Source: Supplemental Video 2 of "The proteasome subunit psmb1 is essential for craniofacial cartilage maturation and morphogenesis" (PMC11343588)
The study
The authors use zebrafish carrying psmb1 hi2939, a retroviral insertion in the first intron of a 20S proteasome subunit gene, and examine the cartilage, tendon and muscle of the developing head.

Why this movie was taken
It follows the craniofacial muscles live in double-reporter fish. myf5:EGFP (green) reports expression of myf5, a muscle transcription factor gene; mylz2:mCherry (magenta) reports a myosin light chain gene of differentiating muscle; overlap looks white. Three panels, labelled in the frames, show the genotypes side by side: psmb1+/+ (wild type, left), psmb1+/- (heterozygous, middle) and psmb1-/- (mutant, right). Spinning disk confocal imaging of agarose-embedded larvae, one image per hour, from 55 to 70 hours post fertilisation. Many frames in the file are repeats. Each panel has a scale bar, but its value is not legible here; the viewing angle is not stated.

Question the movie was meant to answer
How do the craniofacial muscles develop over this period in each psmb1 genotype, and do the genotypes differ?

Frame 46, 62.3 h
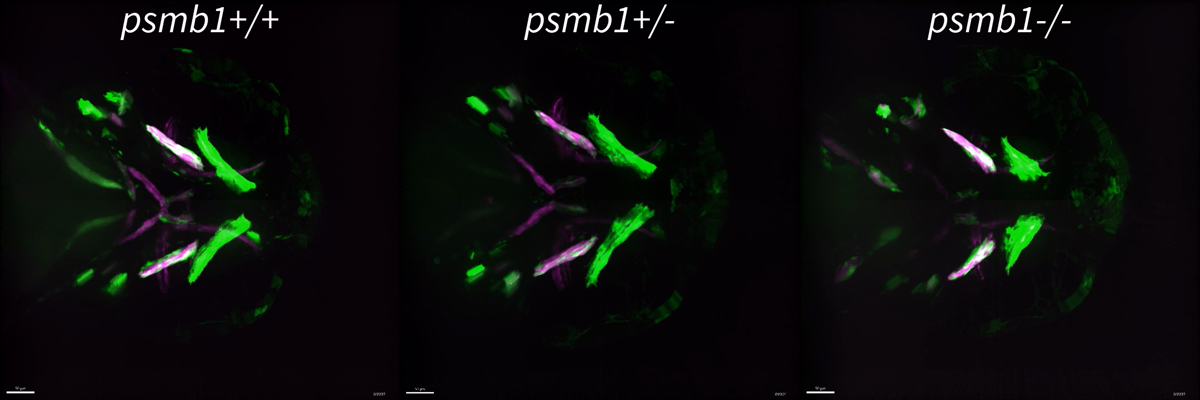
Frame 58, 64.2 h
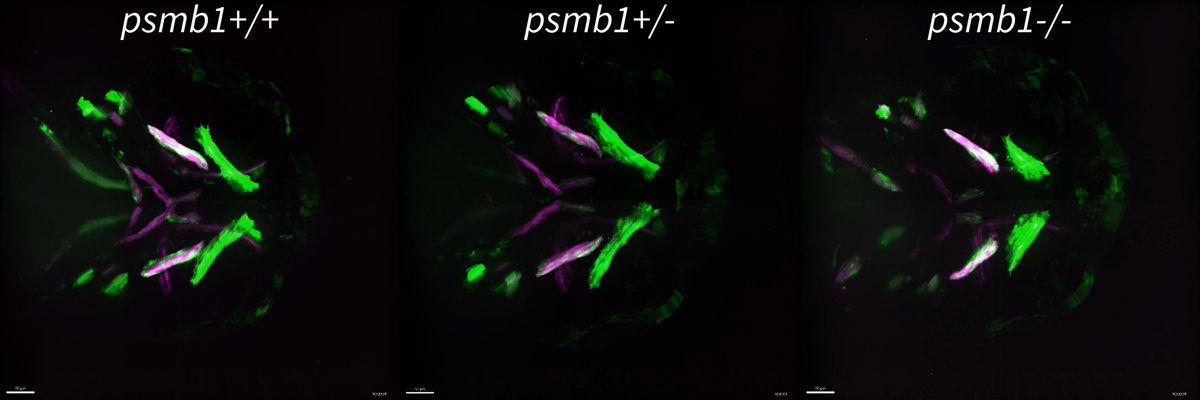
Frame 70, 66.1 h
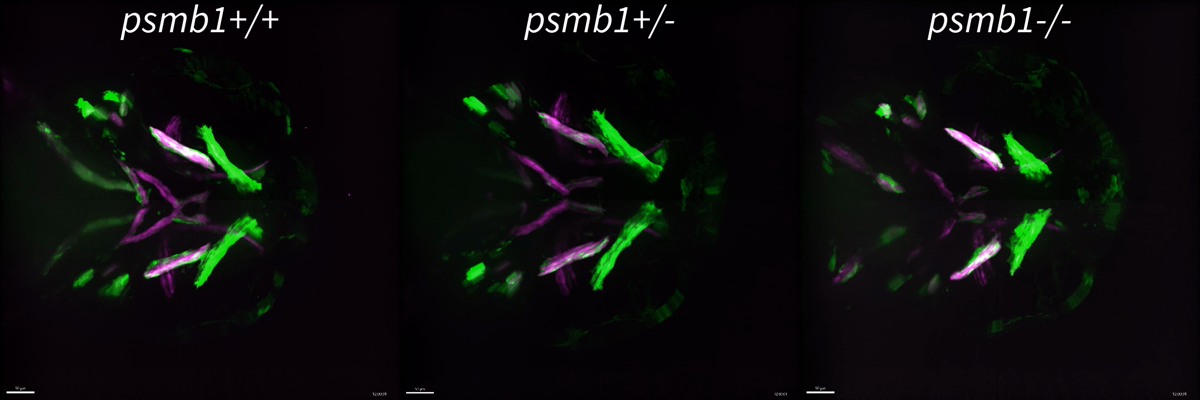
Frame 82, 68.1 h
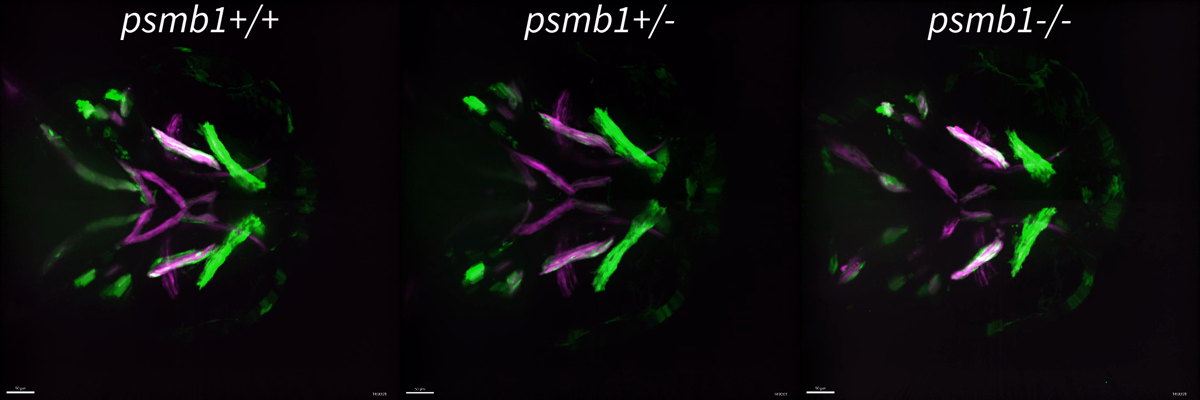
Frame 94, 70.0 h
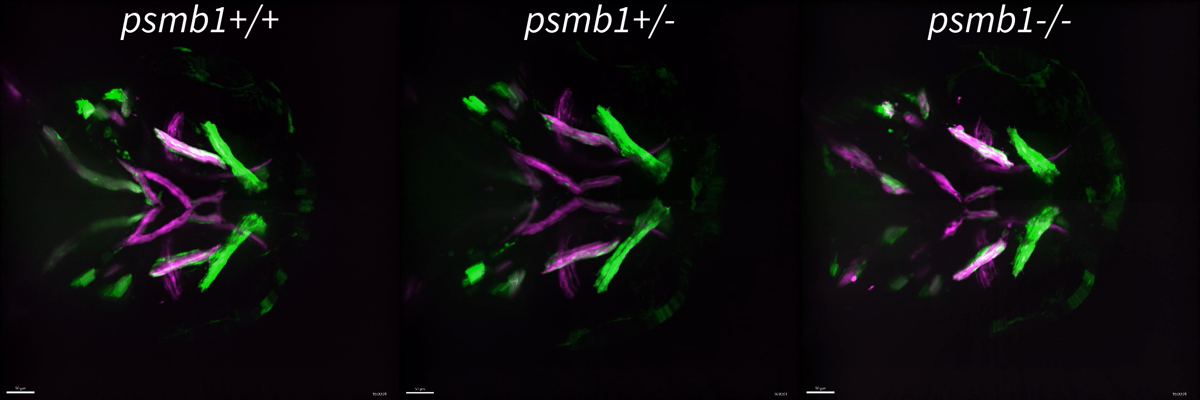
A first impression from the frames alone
In the mutant, fast-muscle differentiation proceeds while forward growth and midline joining lag. Seen: mCherry in the mutant's midline strands rises repeatedly from about 64 h, yet their tips advance little and left and right stay apart to 70 h. In wild type the joined tips move forward continuously. Inference: mylz2 activation does not need midline joining or normal forward growth, so the block may lie in the unlabelled midline tissue (tendon or cartilage) and not in the myogenic programme.

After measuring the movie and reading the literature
Mutant jaw muscles brighten late but advance slowly
In the one filmed fish lacking psmb1, the muscles under the jaw gain a muscle-protein reporter about ten hours late and then strongly, while their tips move forward at half the normal speed, similar to the slowed cartilage filmed in another mutant fish.

The ventral jaw muscles of zebrafish meet at a midline tendon junction. The first reader proposed that in psmb1 mutants these muscles differentiate while growth and joining lag, so the block lies in tendon or cartilage rather than the muscle programme. The tests that would decide this, namely muscle, tendon and cartilage in one mutant, imaging beyond 70 h, and transplants, cannot be run from these files. Everything below rests on one fish per genotype per movie.

The observation holds in part. On 2 of 2 sides of the one mutant, strand mCherry is dim until about 63.5 h, then rises 7.8-fold over 64-70 h, against 1.9-fold in wild type, over a flat background. Tips advance 1.8 px per hour against 3.5 in both siblings. Several measurements narrow the claim. 'Proceeds' hides a lag of 9-10 h. The rise is not confined to the midline. Neighbouring bundles also advance less, and relative to them the strand tips barely differ from wild type, so the slowing is regional. The halves do not simply stay apart: tips close from 31 px at about 59 h to 18 px at 70 h, although gap methods disagree, and the heterozygote also keeps a small gap.

The other movies, 2 of 2, fit slow surrounding tissue. Mutant ceratohyal apex moves 25 px in 15 h against about 50 in siblings; its late speed, 1.4 px per hour against 3.8, is close to that of the muscle tips. Mutant scxa-positive midline cells remain a ragged block that hardly advances. That muscle tips are held back by this tissue is inferred from matched speeds in different fish.

The inference that the muscle programme is spared is not supported. Mutant mylz2-positive cells have less myod1, myog, mymk and mylpfa RNA at 72 hpf, and sox10-driven psmb1 rescues cartilage and tendon but muscle only partly; the authors conclude that muscle needs psmb1 inside and outside itself. Reporter brightness may also be inflated by slow protein turnover, which is untested.

The source paper shows the fixed end state, short MHC-positive muscles apart at 72 hpf, without these kinetics. The nearest paper opened, on cyp26b1, already describes differentiated jaw muscles that elongate slowly and connect poorly at the same junction through a crest-dependent tendon defect. What is left is the late, steep reporter time course in one mutant: a new case of a known kind, of modest interest.

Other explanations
(a) Primary muscle defect (few or poorly fused myoblasts), with cartilage slowed independently: about 20%. For: RNA-seq and possible fusion defect in the paper, short MHC+ fibres, late reporter. Against: similar cartilage and muscle speeds; partial muscle rescue from sox10+ tissue.
(b) Plain developmental delay: about 15%. For: the gap is still narrowing. Against: one time shift does not fit, as intensity catches up by 68-70 h while displacement does not; at 72 hpf fibres are still short and apart; the paper states only a 1-2 h delay.
(c) Display or drift artefact: under 5%. Flat background, rim drift 1-2 px over the window. Viewing tilt may account for part of the residual gap, as the het has one too.
(d) A contributor compatible with any of these, about 20-30%: the mCherry surge partly reflects slow reporter turnover in proteasome-deficient cells. For: surge in several muscles while mylpfa RNA is low at 72 hpf. Against or open: turnover never measured; the signal is low for hours beforehand, which simple accumulation would not predict; RNA is from pooled cranial cells.

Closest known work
Nearest: PMC5739505 (opened), cyp26b1 zebrafish. Same: jaw muscles form, but interhyal and intermandibularis posterior muscles elongate to the midline more slowly and connect poorly there; tenoblasts form but do not condense; mosaics show a neural-crest need. Differs: there, muscle differentiation timing is normal and fibres go to ectopic places; here the reporter is about 10 h late and muscles are short. Left as new: only the delayed, steep reporter time course and the tip speeds in psmb1 mutants.
PMC2634972 (opened): reviews crest ablation, after which myosin-based differentiation starts but jaw muscles are severely reduced. Same principle, other animals.
PMC11343588 (opened): source paper.
PMC6662971, PMC10445799, PMC9404950: seen in searches only.

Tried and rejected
Relative-threshold gap: noisy in the mutant as strands brighten. Fixed-threshold gap: biased toward closing; both reported. Lower-strand intensity box: rejected because the front bundle grows into it; replaced by clean boxes. Image-change detection failed on Video 1; redone every sixth frame. Automatic scxa edge jumps between bands in WT and het; only the mutant number is used. WT lower-strand ridge trace dropped out at two images. The white bundle is saturated, so no intensity control. Early mutant tip tracks rest on dim signal (lowest match score 0.83 for the strands, 0.79 for a front bundle).

